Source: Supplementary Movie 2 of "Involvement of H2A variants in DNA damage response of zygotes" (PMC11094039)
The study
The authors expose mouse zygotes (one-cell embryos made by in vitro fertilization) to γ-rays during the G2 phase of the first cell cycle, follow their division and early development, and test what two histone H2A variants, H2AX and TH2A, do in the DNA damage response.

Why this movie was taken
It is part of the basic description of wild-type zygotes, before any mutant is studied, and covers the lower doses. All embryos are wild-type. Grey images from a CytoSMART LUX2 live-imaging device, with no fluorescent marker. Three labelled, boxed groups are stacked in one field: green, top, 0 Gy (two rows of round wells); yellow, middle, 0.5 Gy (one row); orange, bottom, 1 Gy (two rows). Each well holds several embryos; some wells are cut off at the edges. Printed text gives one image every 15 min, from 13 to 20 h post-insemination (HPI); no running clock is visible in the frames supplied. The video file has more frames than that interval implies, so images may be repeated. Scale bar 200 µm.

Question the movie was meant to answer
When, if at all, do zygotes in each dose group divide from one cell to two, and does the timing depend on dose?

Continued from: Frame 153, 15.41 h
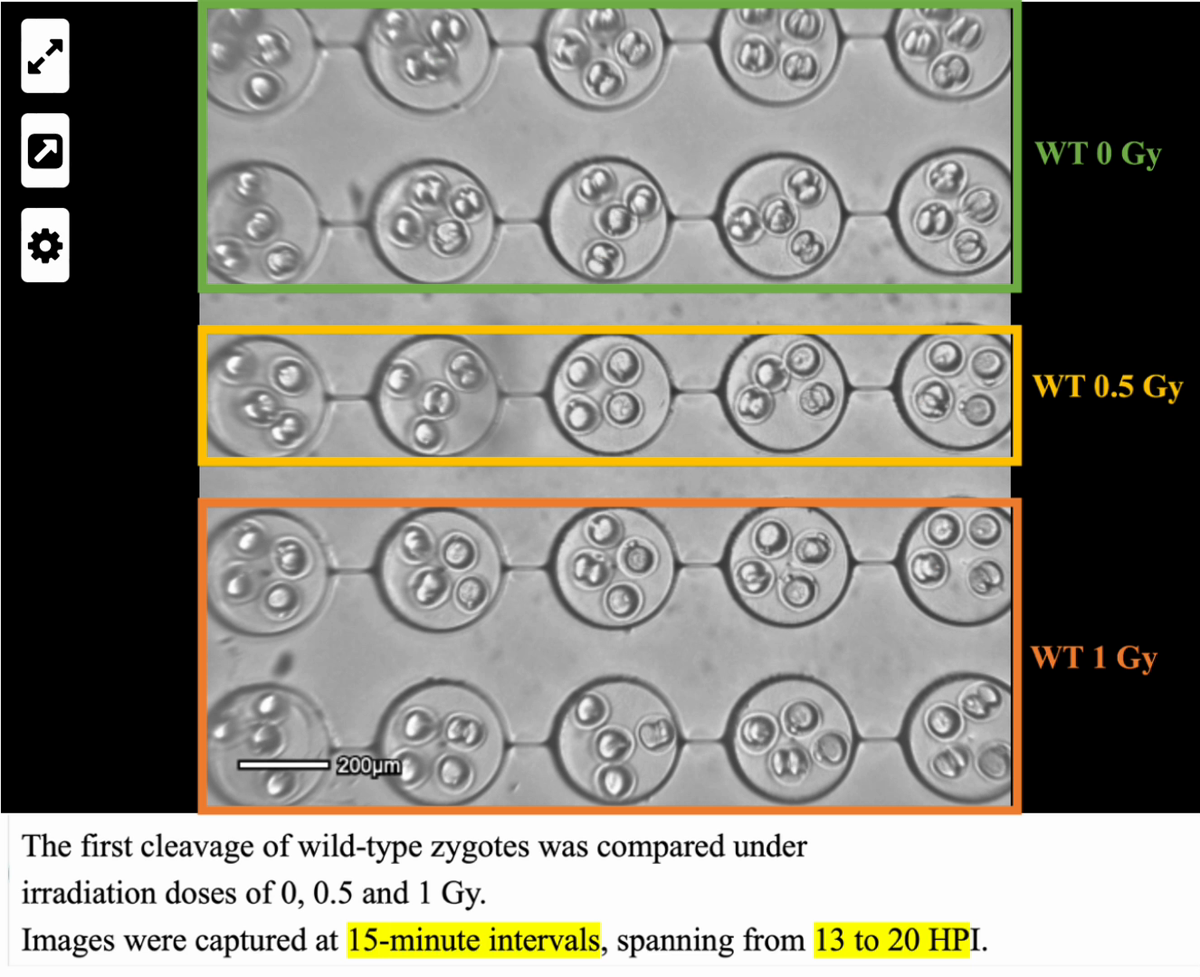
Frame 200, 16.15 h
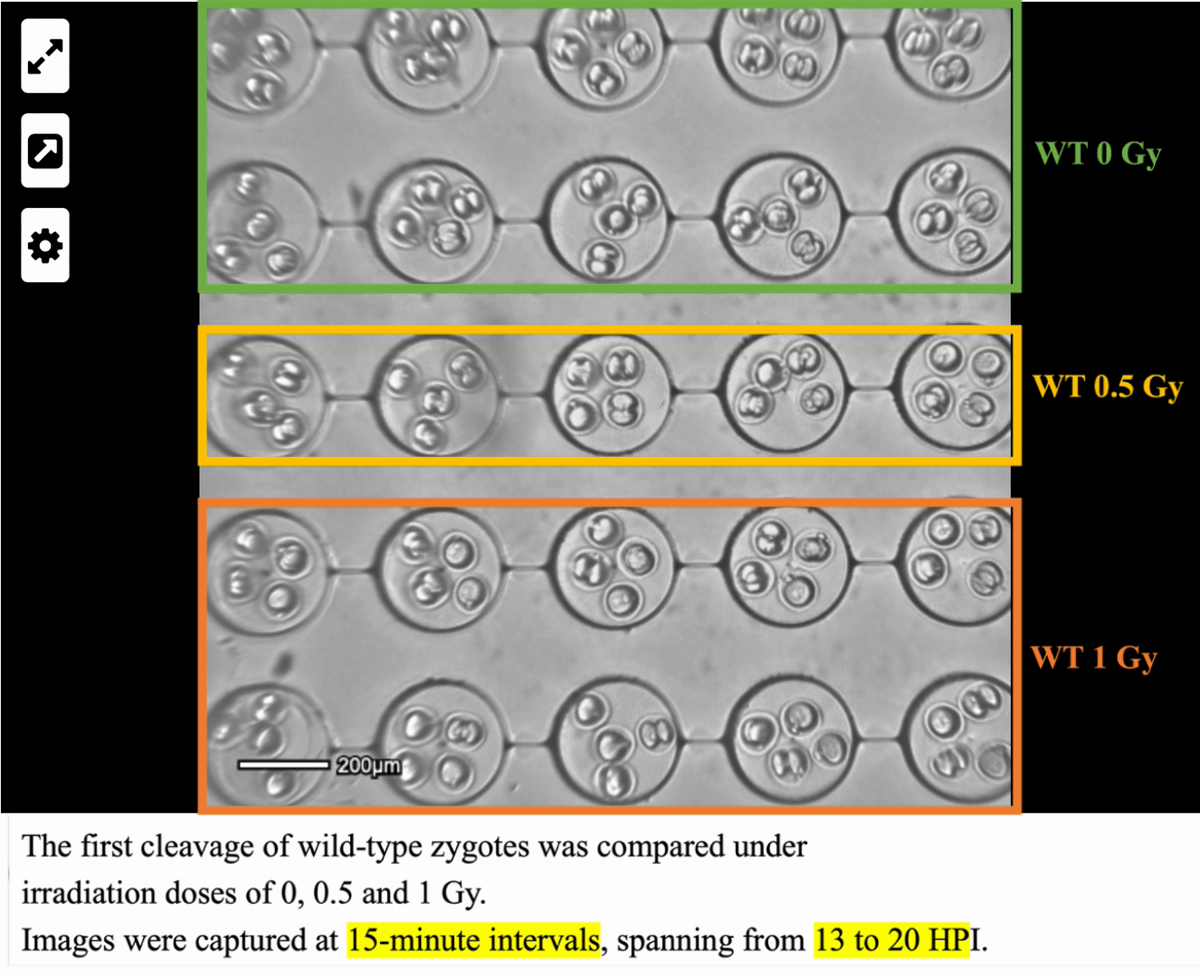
The irradiated zygotes keep leaving their delay, and the stronger wave of cleavage is now at 0.5 Gy, where eight of 20 divide in this interval. In the middle well of that group, where all four cells were round at 15.4 h, one indents by about 15.9 h and three are two-parted by 16.15 h. Others divide in every other well.

At 1 Gy, the blocky cell resolves into two rounded blastomeres, supporting late anaphase with an early furrow. About eight more of the 40 zygotes divide, in both rows, and others sharpen their boundaries, but many remain round.

The last undivided control, in the first upper well, cleaves near 15.7 h. The few controls that now look round are not non-dividers: each earlier changed abruptly, two of them with a visible curved boundary between overlapping parts. They probably divided and now lie with one blastomere above the other, so a round outline at this resolution does not prove a one-cell state.

Both irradiated groups pass the halfway point near 15.9 h, about an hour and a half after controls. Equal delay at 0.5 and 1 Gy argues against simple proportionality to dose. In human fibroblasts a few double-strand breaks suffice for G2 arrest (PMC2924841), so both doses may exceed the threshold and restrain Cdk1 for a similar time, with cell-cycle age adding spread.

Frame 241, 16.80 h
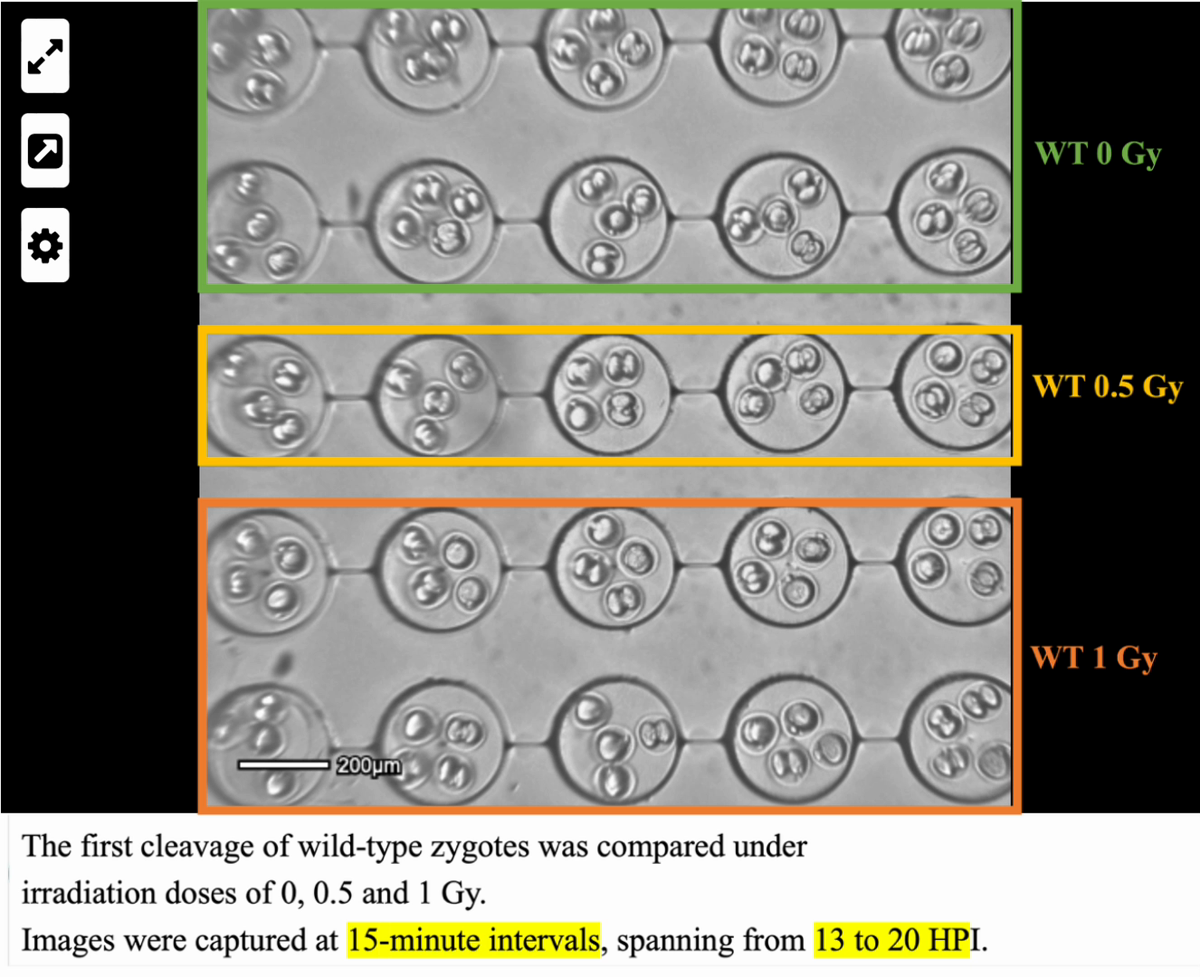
The later irradiated zygotes are now completing the first division at both doses, at a slower pace than in the preceding wave. At 1 Gy, two round cells, one in the middle upper well and one in the second lower well, become two-parted by about 16.5 h, and a blurred neighbour in that lower well changes with them. Another, in the last lower well, has cleaved by 16.8 h, and a cell in the first upper well has turned oval without a furrow, probably anaphase elongation. At 0.5 Gy, one round cell in the last well has divided, and one in the second well now looks bilobed, though its boundary is blurred.

These stragglers probably reached G2 later or took longer to silence checkpoint signalling. About 17 of 20 embryos at 0.5 Gy and 27 of 40 at 1 Gy have divided, which gives no clear dose ranking.

Controls do not visibly change, as expected if all of them have already divided. The 1 Gy cells that have never changed shape are different from the round-looking controls: they are still in their first cycle, delayed or arrested, and an unfertilized egg among them would look the same. Embryos that have divided remain two-celled, as expected in the long second cycle of mouse embryos.

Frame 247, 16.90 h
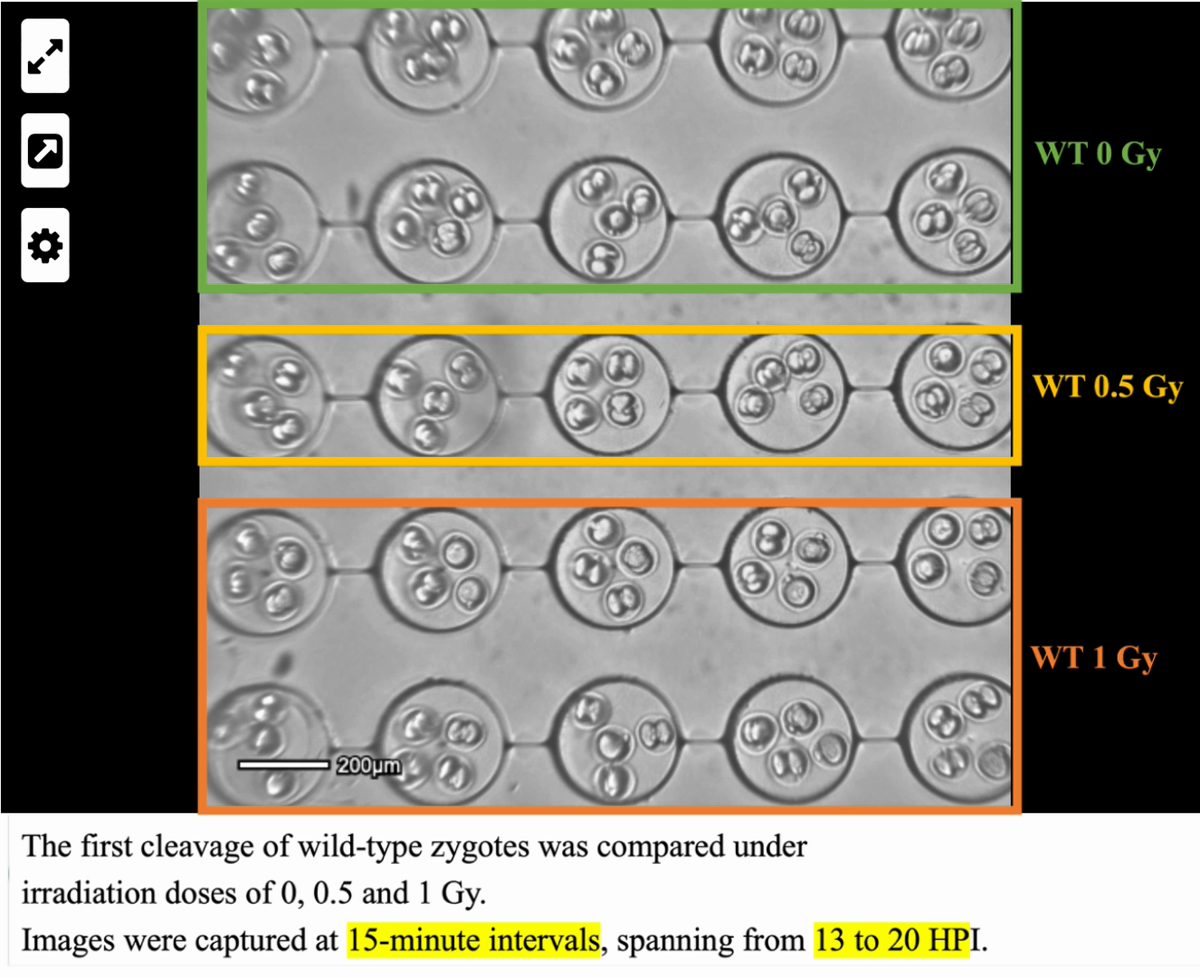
Late irradiated zygotes are still being released into cytokinesis. Within a single imaging step, several cells at both doses change from round to two-parted. At 0.5 Gy, the last round cell in the middle well cleaves, so all four embryos there now look divided, and a round cell in the fourth well also splits. The last unchanged 0.5 Gy cell, in the fifth well, abruptly gains an arc inside its outline and is probably dividing along the line of view. At 1 Gy, in the lower row, a cell in the second well becomes bilobed, one in the third well is pinched from opposite sides, probably by an actomyosin ring that has closed or is closing, and one in the fourth becomes irregular and two-parted. In the first upper well, the cell that was oval at 16.8 h splits, again consistent with anaphase elongation.

These cells divide about three hours after the first controls, although neighbours given the same dose cleaved up to two hours earlier. That spread probably reflects differences in cell-cycle age, break number and repair time, each affecting when Cdk1 is released. Essentially all 0.5 Gy embryos have now divided, against about 31 of 40 at 1 Gy, the first hint that some 1 Gy zygotes stay delayed longer. Controls do not visibly change.

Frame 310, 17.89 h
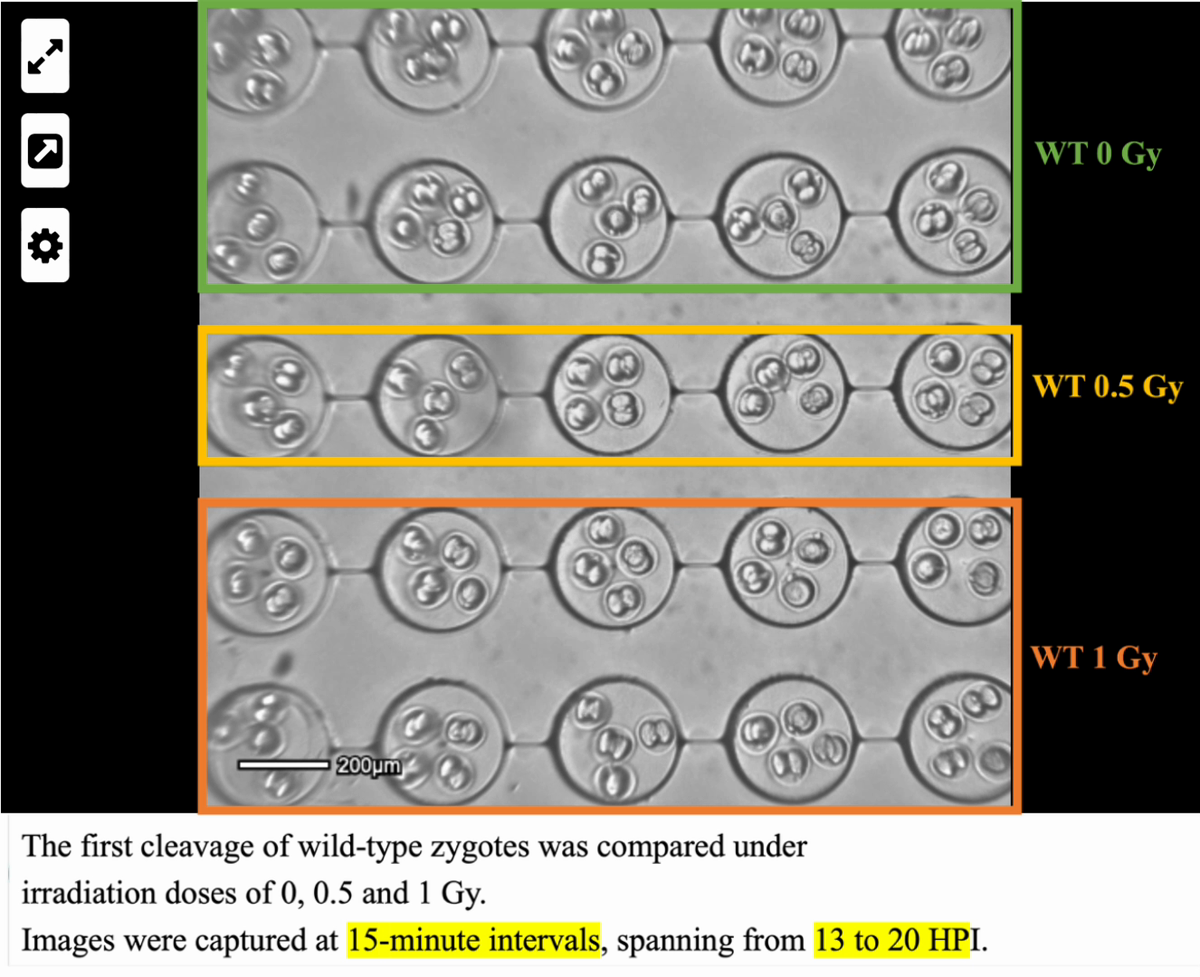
Late cleavage is now confined to the 1 Gy zygotes, so at least some embryos in that group were delayed rather than permanently arrested. In the lower row, a round cell in the third well becomes two-parted by about 17.2 h, and one in the fourth well starts to deform then and shows a boundary by about 17.4 h; an out-of-focus cell in the first well separates into two parts at the same time. In the upper row, a notched cell in the third well and a cell in the second gain a boundary by about 17.4 h, while that second well's round neighbour cleaves only between 17.7 and 17.9 h, about four hours after the first control. These cells probably needed longer to repair breaks or reactivate Cdk1, although a prolonged mitosis would look similar.

The 0.5 Gy group has no round cells left to divide. About six of 40 embryos dividing here at 1 Gy and none of 20 at 0.5 Gy hints at a longer tail at 1 Gy, but with so few late cells this could still be chance. Controls are unchanged. About three 1 Gy cells remain without a clear division, one of them cropped and blurred at the edge of the last lower well, and no two-celled embryo visibly begins second cleavage.

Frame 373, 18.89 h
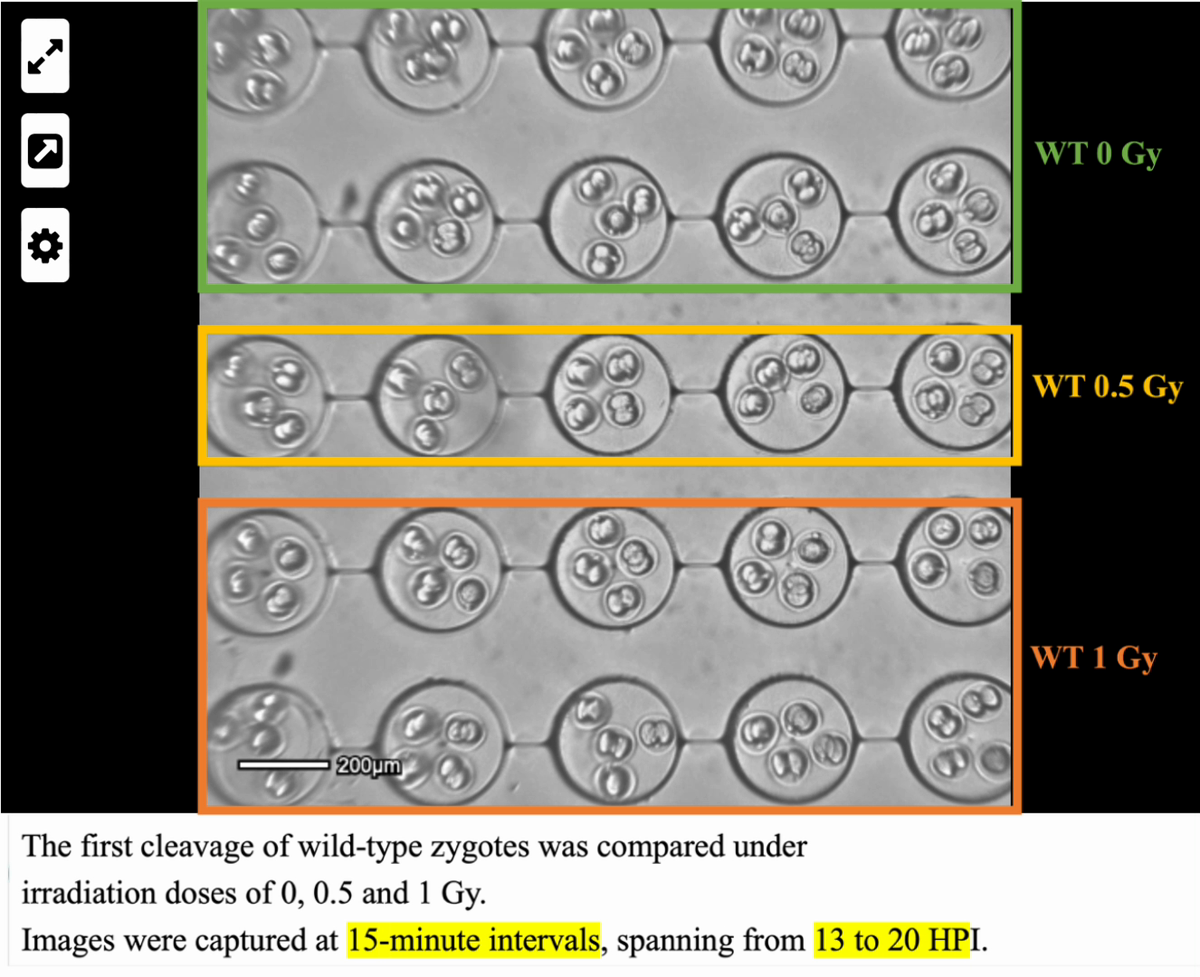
A very late 1 Gy zygote has now been released into cytokinesis, so its long one-cell state was delay rather than permanent arrest. This cell, in the fourth well of the upper row, is round at 18.4 h, oval by about 18.65 h and two-parted by 18.9 h, nearly five hours after the first control cleaved. The oval step fits anaphase elongation, as in earlier dividers. It probably carried breaks that were slow to repair, or was slow to rebuild Cdk1 activity, although spindle-checkpoint delay within mitosis would also fit.

The late divider in the upper second well, oval with a boundary at about 17.4 h, looks rounder now, with a small crescent left at one side. Several controls rounded in the same way after dividing, so its blastomeres have probably turned to lie one above the other; a regressed furrow is possible but is not needed to explain the shape.

No new cleavage appears at 0 or 0.5 Gy, where every embryo that can be followed has already changed. This lengthens the 1 Gy tail by one embryo. One clear 1 Gy cell, in the last upper well, is still round and unchanged, and no second cleavage is visible.

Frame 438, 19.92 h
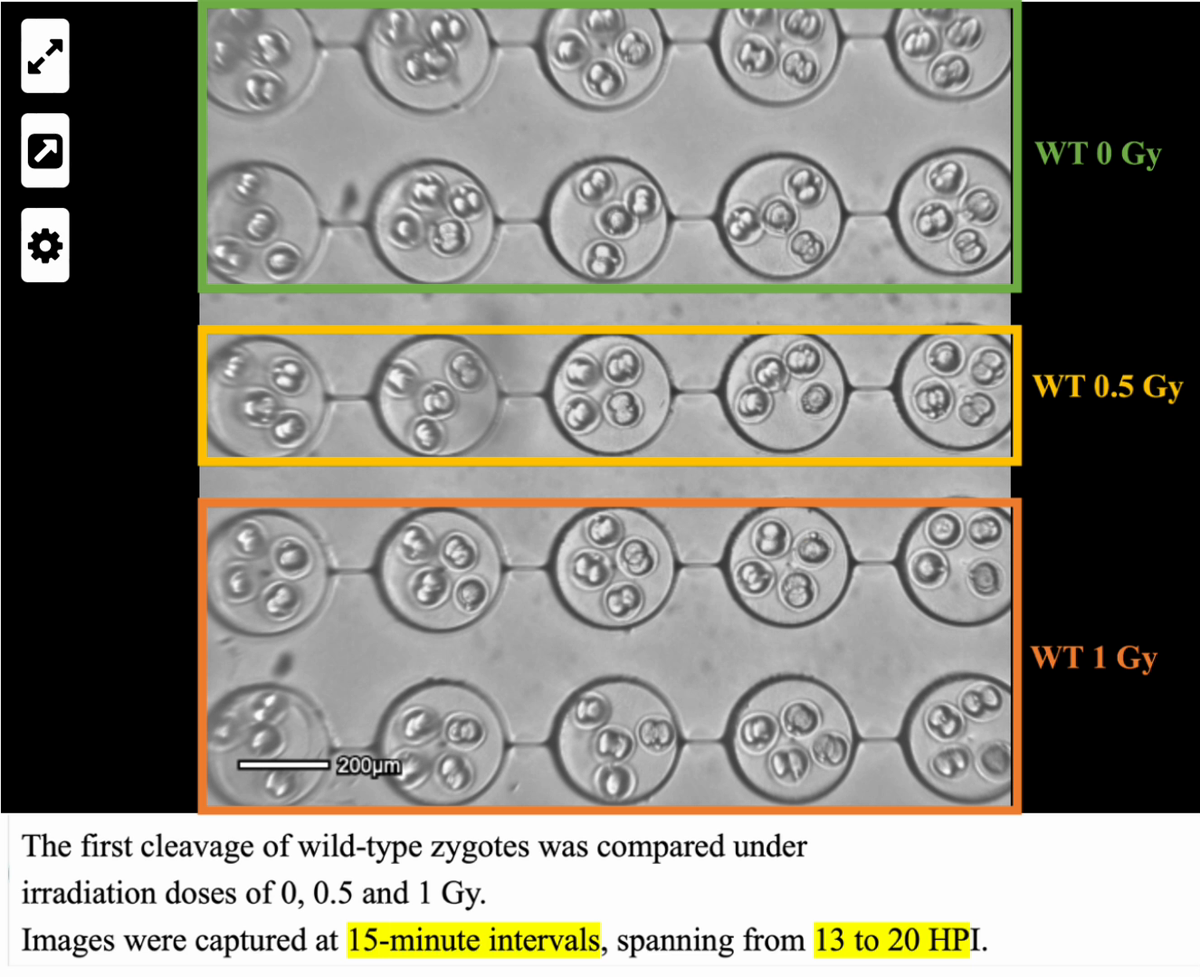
The first-cleavage response has essentially run its course: over this last hour no embryo at any dose divides. The late 1 Gy zygote in the fourth upper well stays two-parted, so its furrow has held. One clear 1 Gy cell, in the last upper well, has never changed shape, and a cropped, blurred one in the last lower well is uncertain; they could be arrested, unfertilized, or delayed beyond 20 h. Other round-looking embryos, including a few controls, had an abrupt division-like change earlier and are probably two blastomeres seen end-on.

Across the movie, both doses postponed the typical cleavage by about an hour and a half, from about 14.4 to 15.9 h, yet about 38 of 40 embryos at 1 Gy and essentially all 20 at 0.5 Gy divided. That fits a temporary G2 checkpoint that holds Cdk1 back and then releases it, although slower mitosis is not excluded. Onset and midpoint were similar at 0.5 and 1 Gy. Only the longer 1 Gy tail hints at dose dependence, and it rests on a few embryos.

Divided embryos remain two-celled, consistent with the long second cycle in mice, when the major wave of zygotic transcription is known to begin. Cleavage alone cannot show whether their DNA was fully repaired.

